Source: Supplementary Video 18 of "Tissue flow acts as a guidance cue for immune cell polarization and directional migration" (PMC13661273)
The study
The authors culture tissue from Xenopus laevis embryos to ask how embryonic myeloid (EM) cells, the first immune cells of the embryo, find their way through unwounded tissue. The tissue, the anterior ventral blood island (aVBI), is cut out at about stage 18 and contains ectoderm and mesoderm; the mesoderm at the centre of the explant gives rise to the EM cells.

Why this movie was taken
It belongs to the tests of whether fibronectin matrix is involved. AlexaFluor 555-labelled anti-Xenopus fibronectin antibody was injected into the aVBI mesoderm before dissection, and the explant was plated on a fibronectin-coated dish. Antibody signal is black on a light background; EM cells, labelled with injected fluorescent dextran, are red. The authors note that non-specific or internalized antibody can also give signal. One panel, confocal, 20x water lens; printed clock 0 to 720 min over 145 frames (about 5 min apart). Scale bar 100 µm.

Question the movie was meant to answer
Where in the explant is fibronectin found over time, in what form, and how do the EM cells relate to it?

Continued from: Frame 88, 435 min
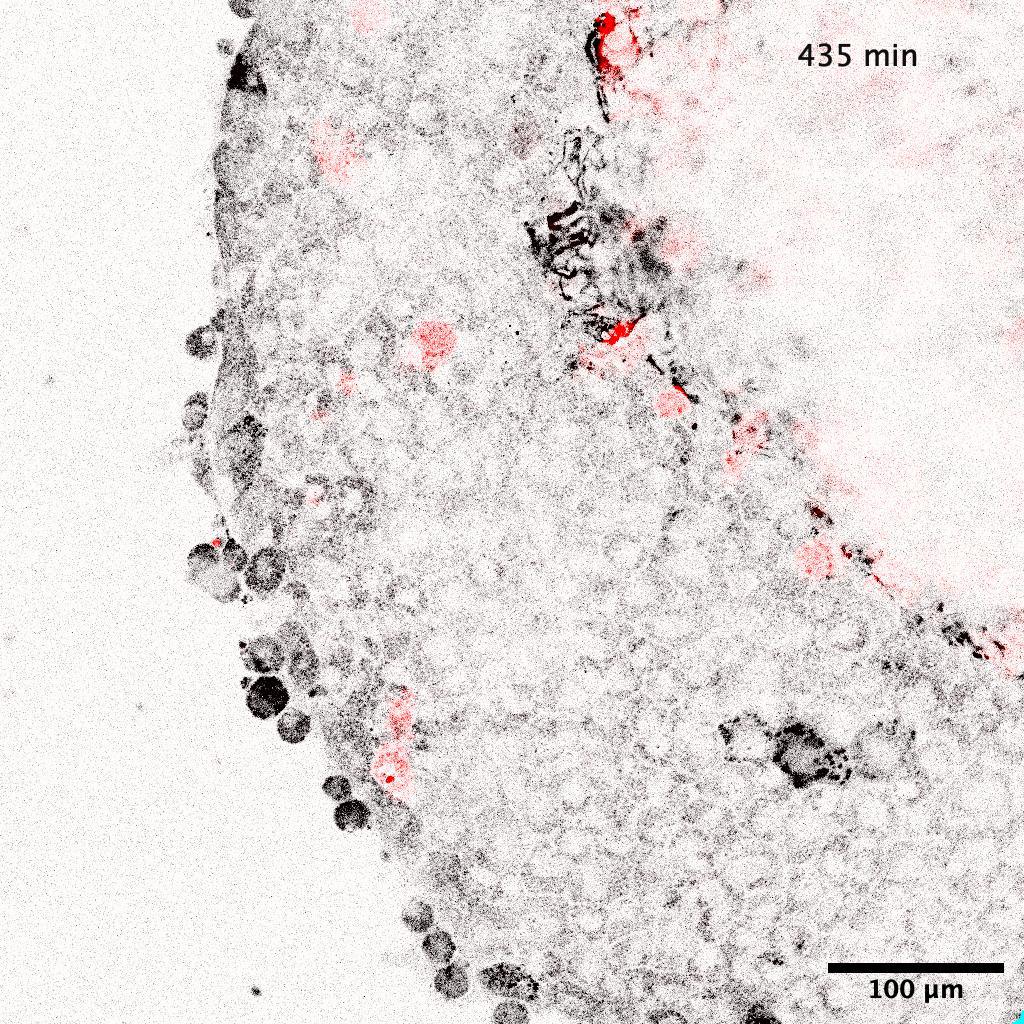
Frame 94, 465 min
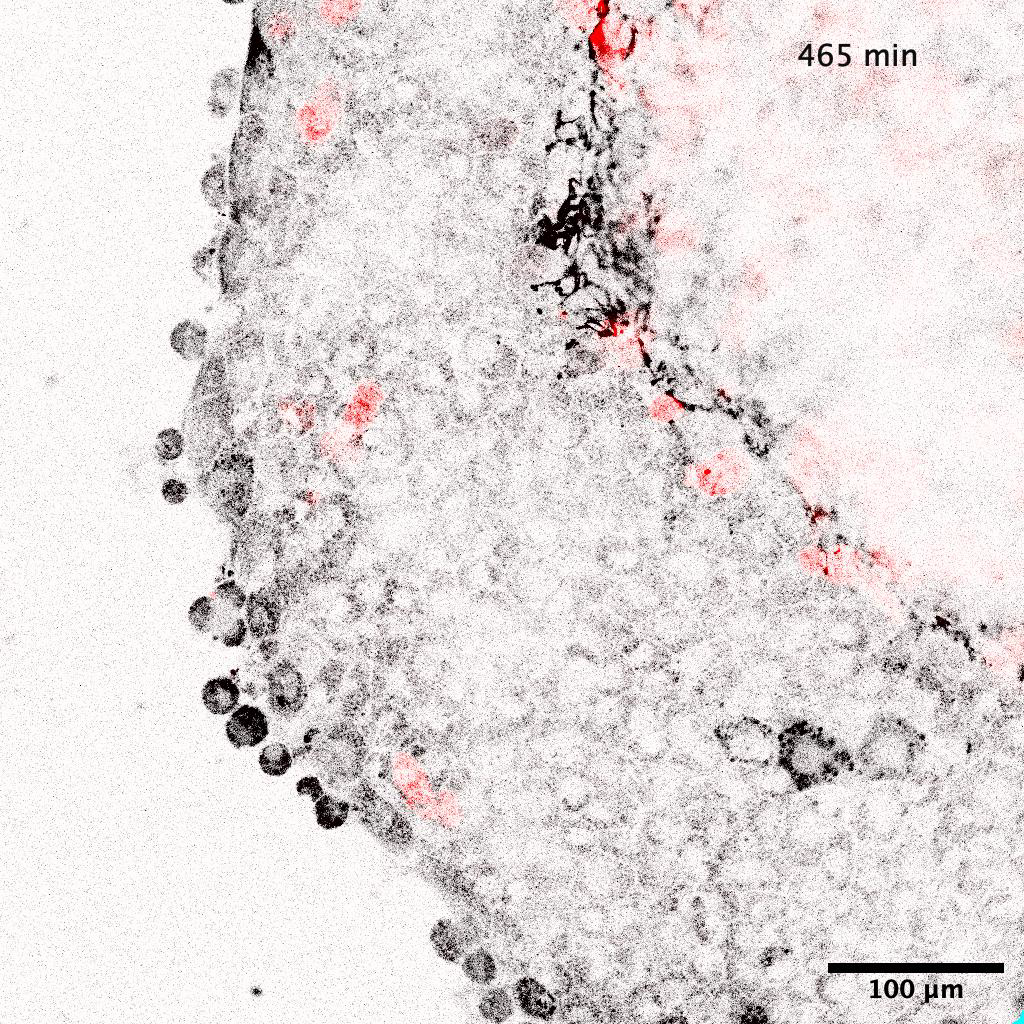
EM cells continue to disperse through the sheet without visible fibronectin tracks, and another one now leaves the inner boundary. That cell moves about 30 µm outward, mostly by 440 minutes, then rounds up just clear of the boundary fibronectin. Beside it, scattered pieces link into a nearly continuous thread, so matrix lines the boundary but does not extend with the departing cell. The cell that last left the deposit travels about 55 µm toward the margin, while the one at the lower edge slides roughly 35 µm along the margin and stays elongated. Edge geometry or contact with neighbouring cells could be steering it; only grain surrounds both.

The fibronectin deposit is remodelled where it stands: its ladder-like strands condense into a dense knot by about 455 minutes, and a fan re-forms at the dextran-bright cell by 465. This repeated gathering and spreading suggests cyclic traction, though focus may add to it.

The antibody-dense cells outside the margin stay round and separate, as shed, labelled cells would.

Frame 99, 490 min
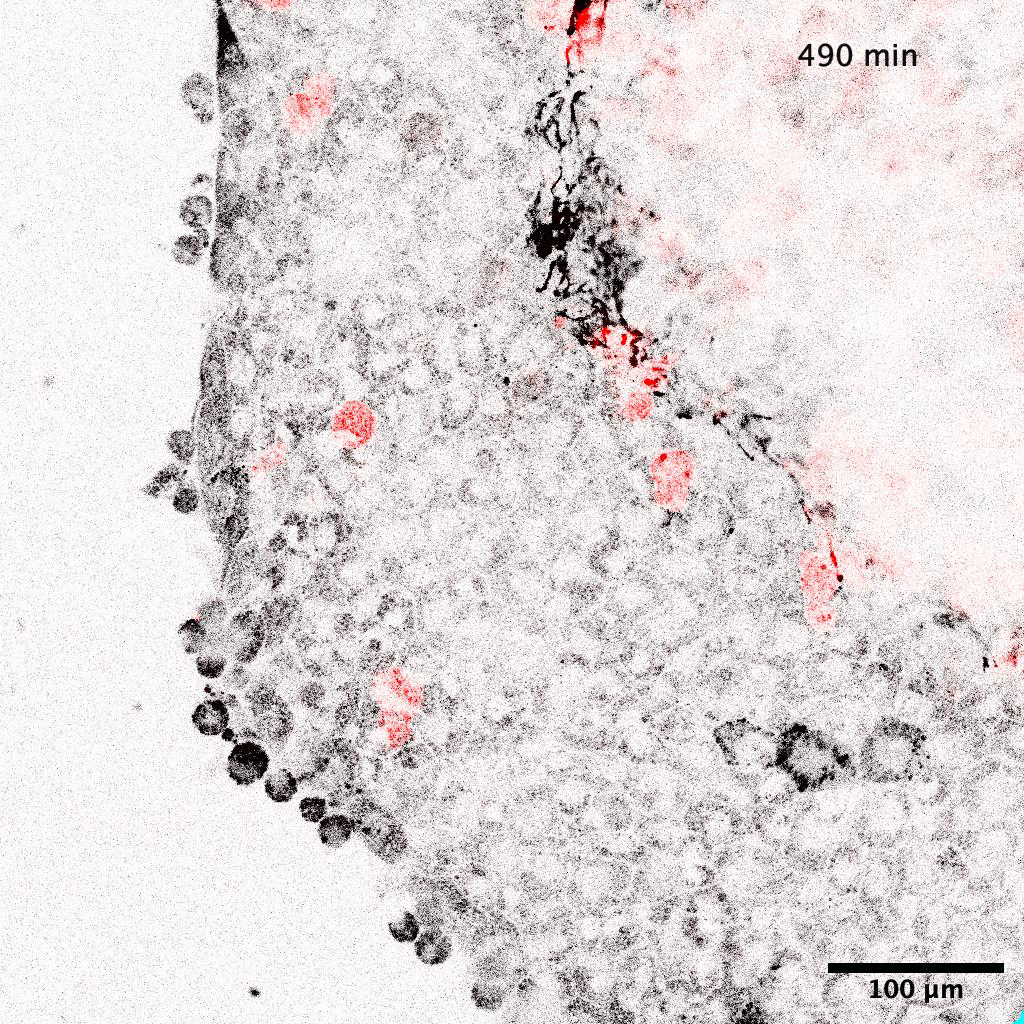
EM cells continue to leave the inner boundary, and their traffic is increasing while the fibronectin stays behind. The cell that had rounded up outside the boundary extends ahead by 475 minutes, then draws its body in, gaining about 25 µm. Farther along, an EM cell that lay along the boundary swings outward into the sheet, its narrow rear still touching a fibronectin thread, perhaps as a trailing attachment. Two or three round bodies with faint dextran and some antibody also travel 25–45 µm outward from the deposit, and could be weakly labelled EM cells that took up antibody.

The EM cell near the lower edge shortens, rounds by 475 minutes, then re-elongates and moves about 50 µm away from that edge. This repolarization occurs with only grain around it.

In the deposit, the upper strands open into long loops and the lower fan compacts again. The boundary thread breaks near the departing cells but draws into a thin line farther along, so remodelling remains local. The upper and lower margins advance about 15–25 µm, ending the retreat there.

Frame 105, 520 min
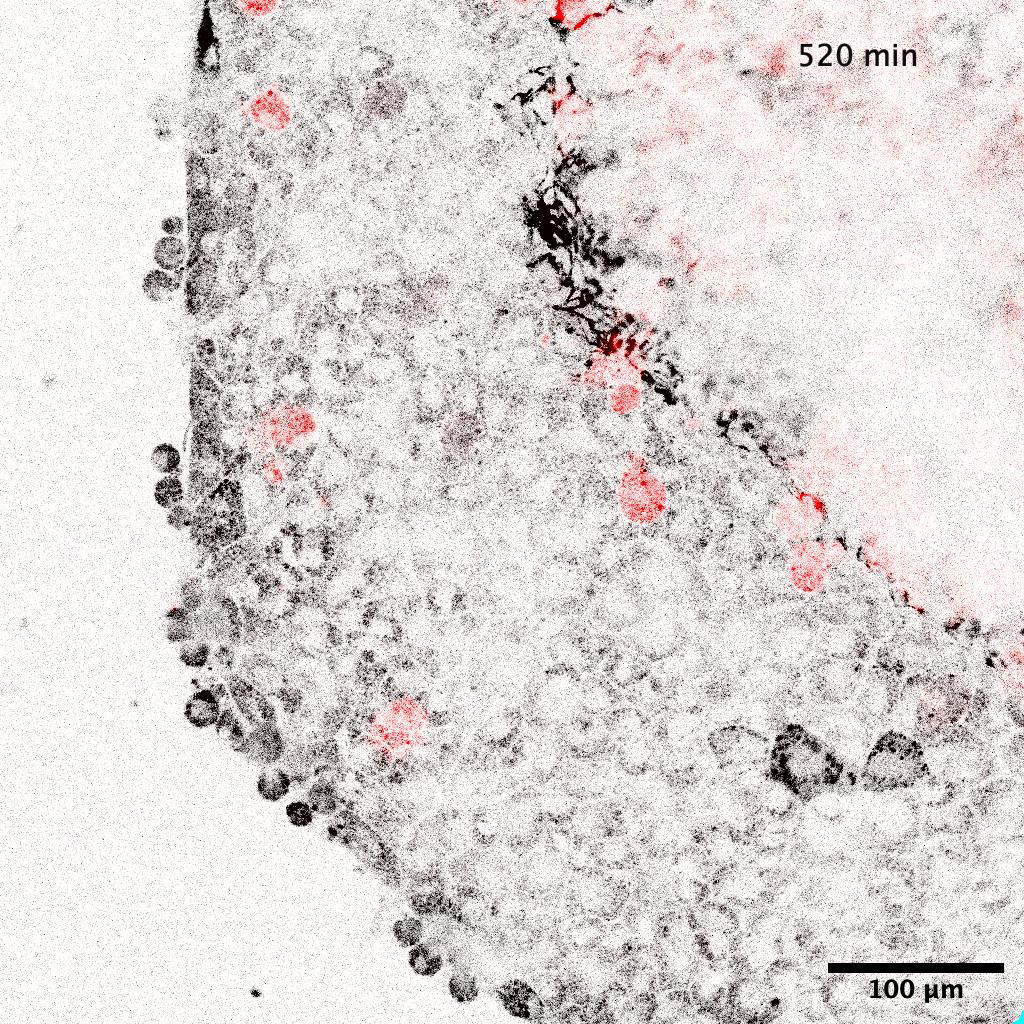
EM cells keep dispersing at independent speeds, and a second cell now follows the one that swung out from the boundary. That earlier cell pulls its narrow rear off the fibronectin thread by about 505 minutes and draws in its body, so the contact was temporary. By 515 minutes another EM cell bulges out just behind it, perhaps through the same opening, while the thread there is reduced to beaded pieces.

In the sheet, the cell nearest the margin starts round, spreads, extends forward from about 505 minutes and gains roughly 35 µm. The lower cell contracts and barely travels. Three round, faintly dextran-positive bodies move another 30–45 µm toward the margin, which itself advances only about 15 µm; sheet spreading alone does not explain that, supporting motile, weakly labelled EM cells. None has visible fibrils ahead.

The deposit stays put around its dense knot. Its inner, grainy region opens into coarse strands, and a dextran-bright cell appears beside the upper loops, possibly parting them.

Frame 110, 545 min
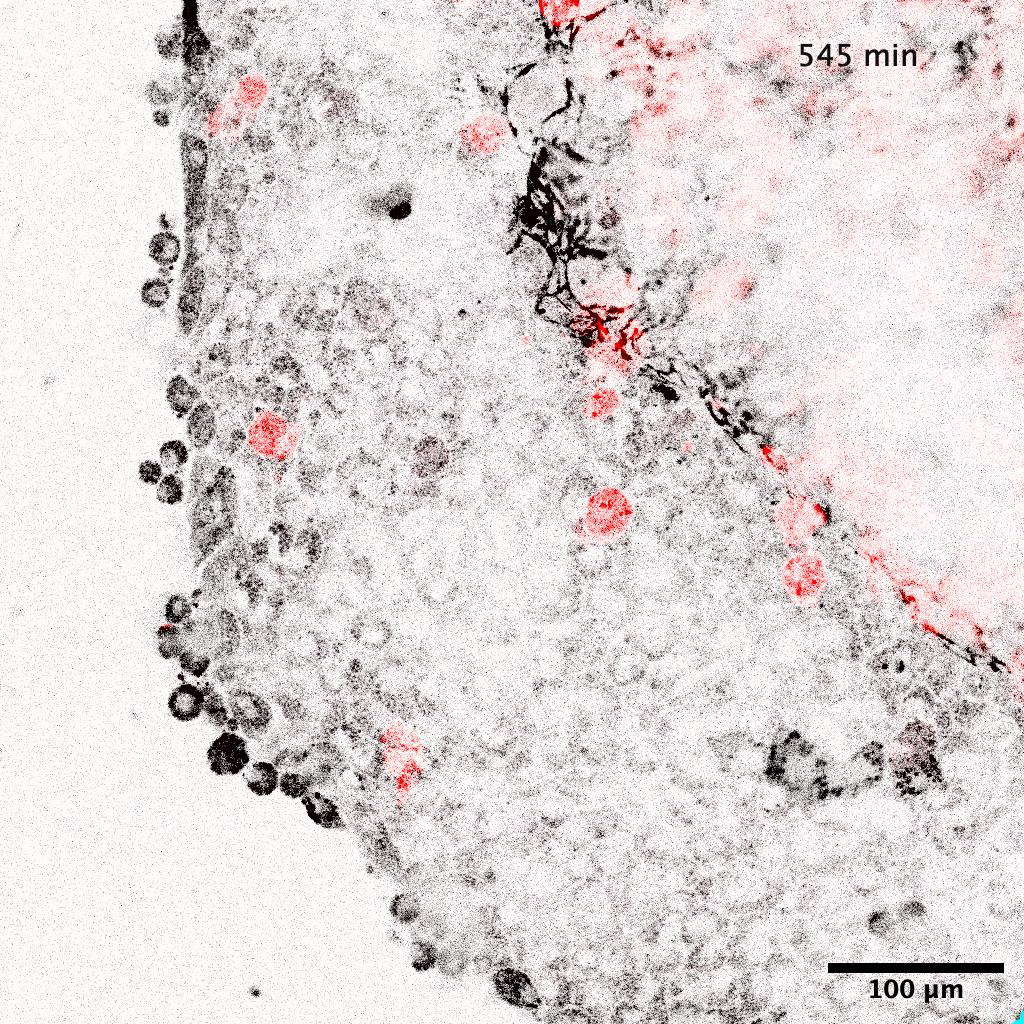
An EM cell has now squeezed through the fibronectin mesh. The dextran-bright cell among the upper loops sits inside them until 530 minutes, straddles their outer side at 535, and is free by 540–545, about 50 µm further out. The loops stay behind and widen into a ring roughly 35 µm across, consistent with strands pushed apart, though focus or another cell could contribute. The matrix here looks more like a passable barrier than a track.

Elsewhere the cells move independently through grainy sheet. The cell that left the inner boundary around 440 minutes extends outward by 535 minutes, then rounds, gaining about 23 µm, while the pair at the boundary barely shifts. The faint round bodies move another 25–30 µm outward with the margin nearly still.

Along the boundary, beaded pieces draw into thin lines, suggesting renewed tension. Another marginal cell turns antibody-dense at 525 minutes and stays so, and a dense, non-fibrillar teardrop appears in the sheet at 540, perhaps a damaged cell or aggregate.

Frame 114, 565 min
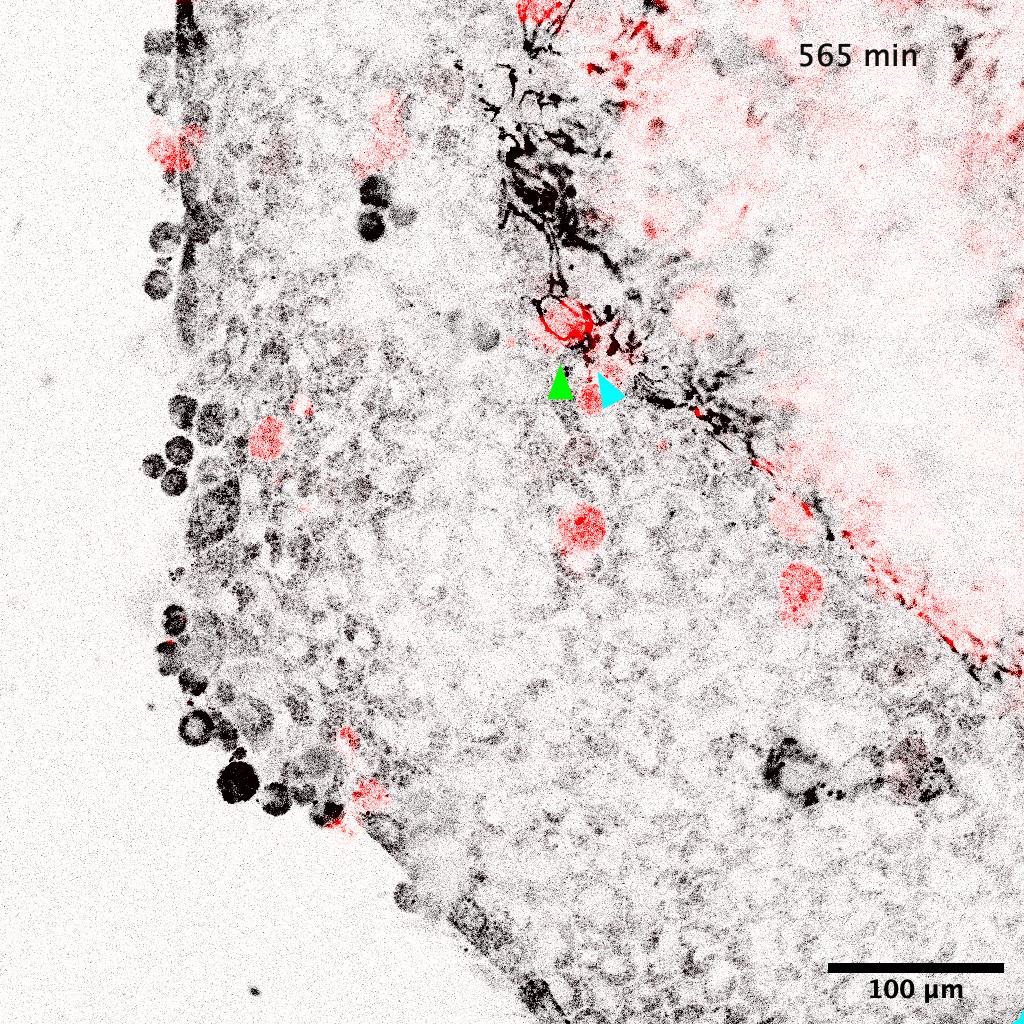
EM cells are now pushing into the fibronectin at the deposit's lower end while those already through spread out freely. By 560 minutes the arrowed cell rounds up in the strands where the stalk ends, about 25 µm outward of the dextran-bright centre seen at 545. Curved threads now wrap around it, running unbroken into the stalk, so they are probably matrix displaced by its body and not processes of the cell.

The cell that squeezed through the upper loops covers another 55 µm or so, mostly by 560 minutes, elongating with no fibrils ahead. Behind it the ring collapses into ragged strands by 555, as if released, though focus could contribute. Two EM cells reach the outer margin: the upper one travels about 45 µm and straddles it, the lower about 25 µm.

The mesoderm on the inner side of the boundary is becoming brighter in both dextran and patchy antibody, continuing a slow rise. Its many EM cells are probably settling into the optical section, so some of the strands now visible at the boundary may have been there before.

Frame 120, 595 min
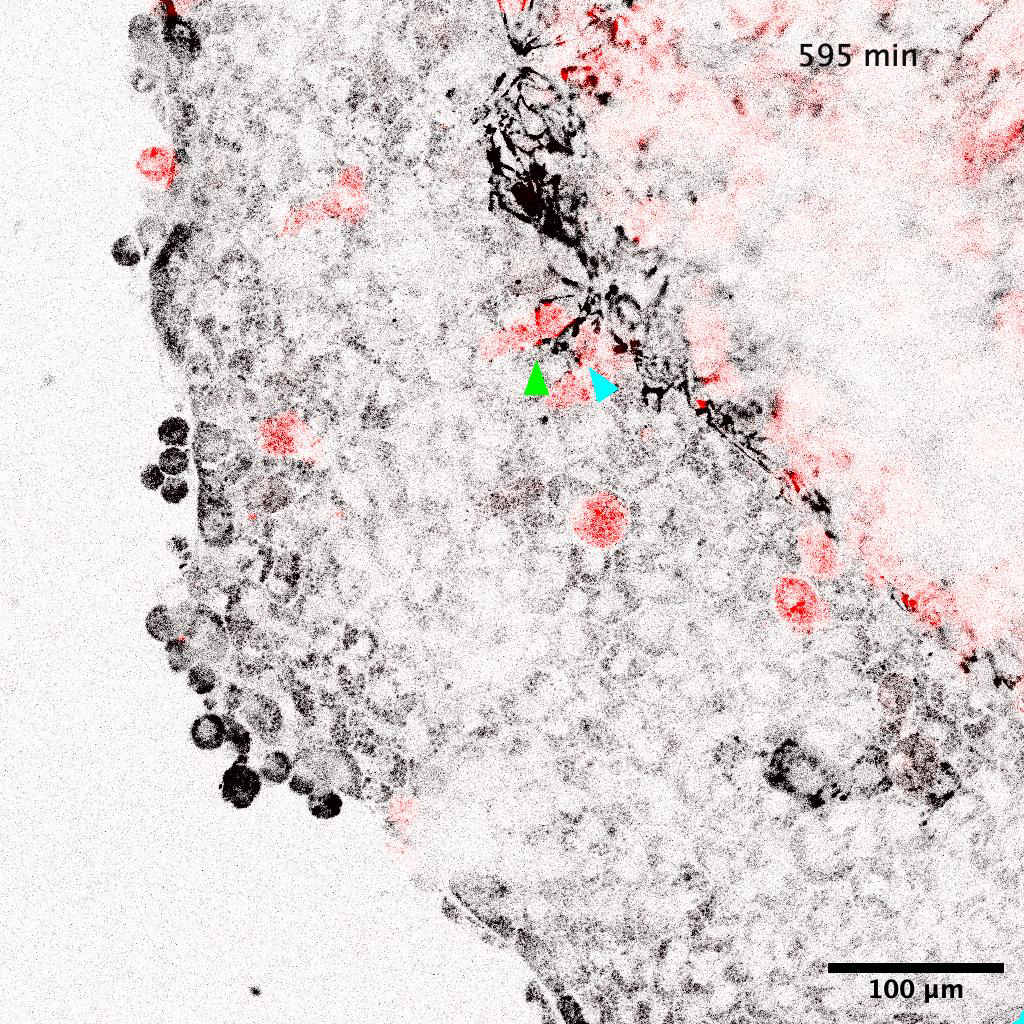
Another EM cell is squeezing out through the fibronectin mesh, at the deposit's lower end. The arrowed cell keeps a round main body inside its collar of strands until about 585 minutes, but a faint lobe already bulges outside the collar by 570. From 590 the lobe lengthens, and by 595 it reaches roughly 30 µm beyond, leaving the cell pinched where fibronectin crosses it. The collar opens and strands splay into a star behind it, as if displaced by the cell body, supporting a passable barrier over a track. A neighbour just beside it also broadens on the outer side, perhaps through an adjacent gap.

The cell that crossed the upper loops extends a thin process, then draws its body forward by 595, travelling about 50 µm without visible fibrils. Its process meets the loose round bodies, but they fade from focus and it shows no antibody load, so uptake is not evident.

The follower at the boundary moves about 25 µm outward. The upper EM cell at the margin rounds up outside it, while the lower one slides along it and dims, probably leaving focus.

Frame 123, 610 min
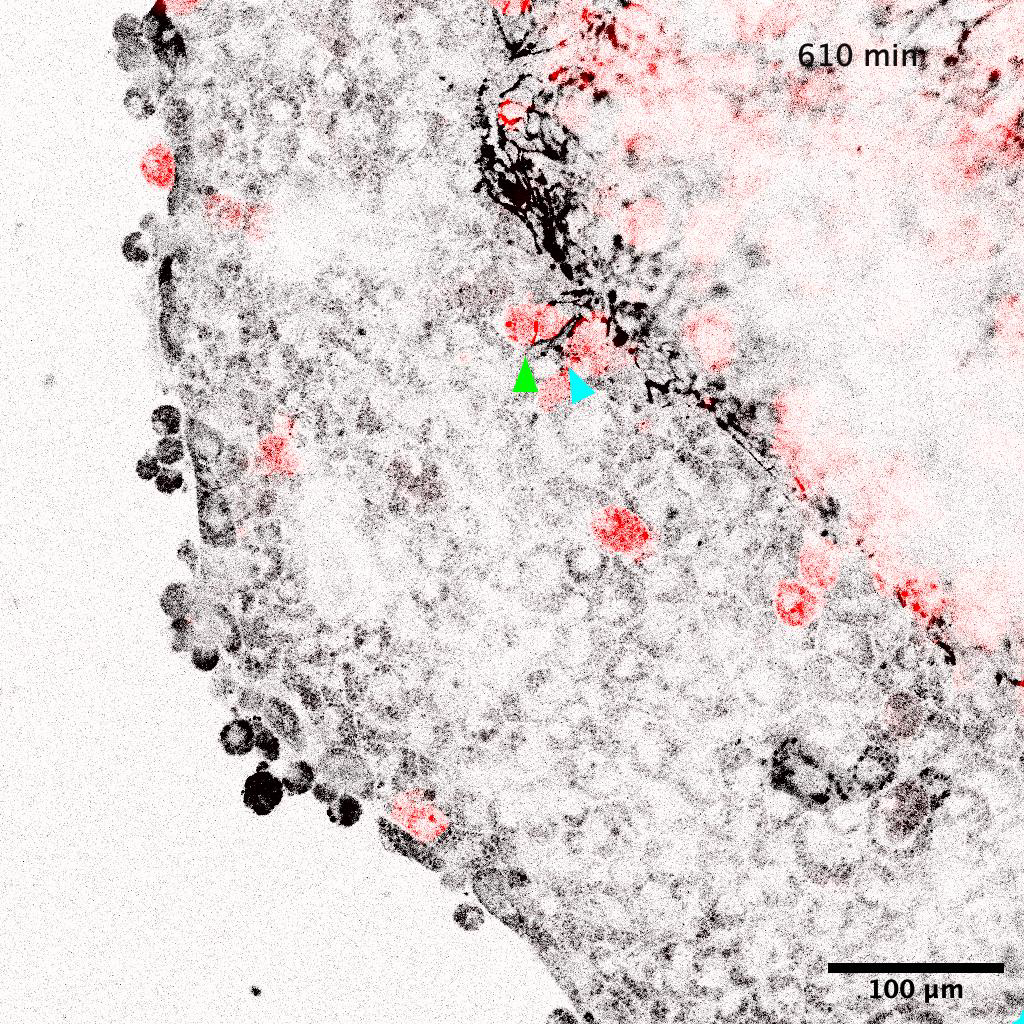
EM cells are still working through the fibronectin at the deposit's lower end, but neither arrowed cell has clearly broken free. The one that pushed a lobe outward pulls its tip back about 12 µm and, by 605 minutes, rounds the outer part into a body joined to an inner portion, with a fibronectin strand lying across the waist between them. The outer part grows as the inner part shrinks, which favours one constricted cell passing through a ring over two cells in contact. Long strands splay between it and the neighbour, which rounds up within the mesh. A dextran-bright cell crossed by strands also appears among the upper loops by 605–610 minutes, perhaps starting another crossing.

Beyond the mesh, the cell that crossed earlier sends a front ahead at 605 minutes, then its body jumps forward, gaining about 50 µm. A faintly labelled cell elongates and moves nearly 60 µm, mostly by 605. Both do so through grain alone, while the boundary pair barely moves.

The lower EM cell at the margin brightens again beside an angular marginal cell, supporting its earlier loss of focus. The adjoining margin retracts about 12–18 µm.

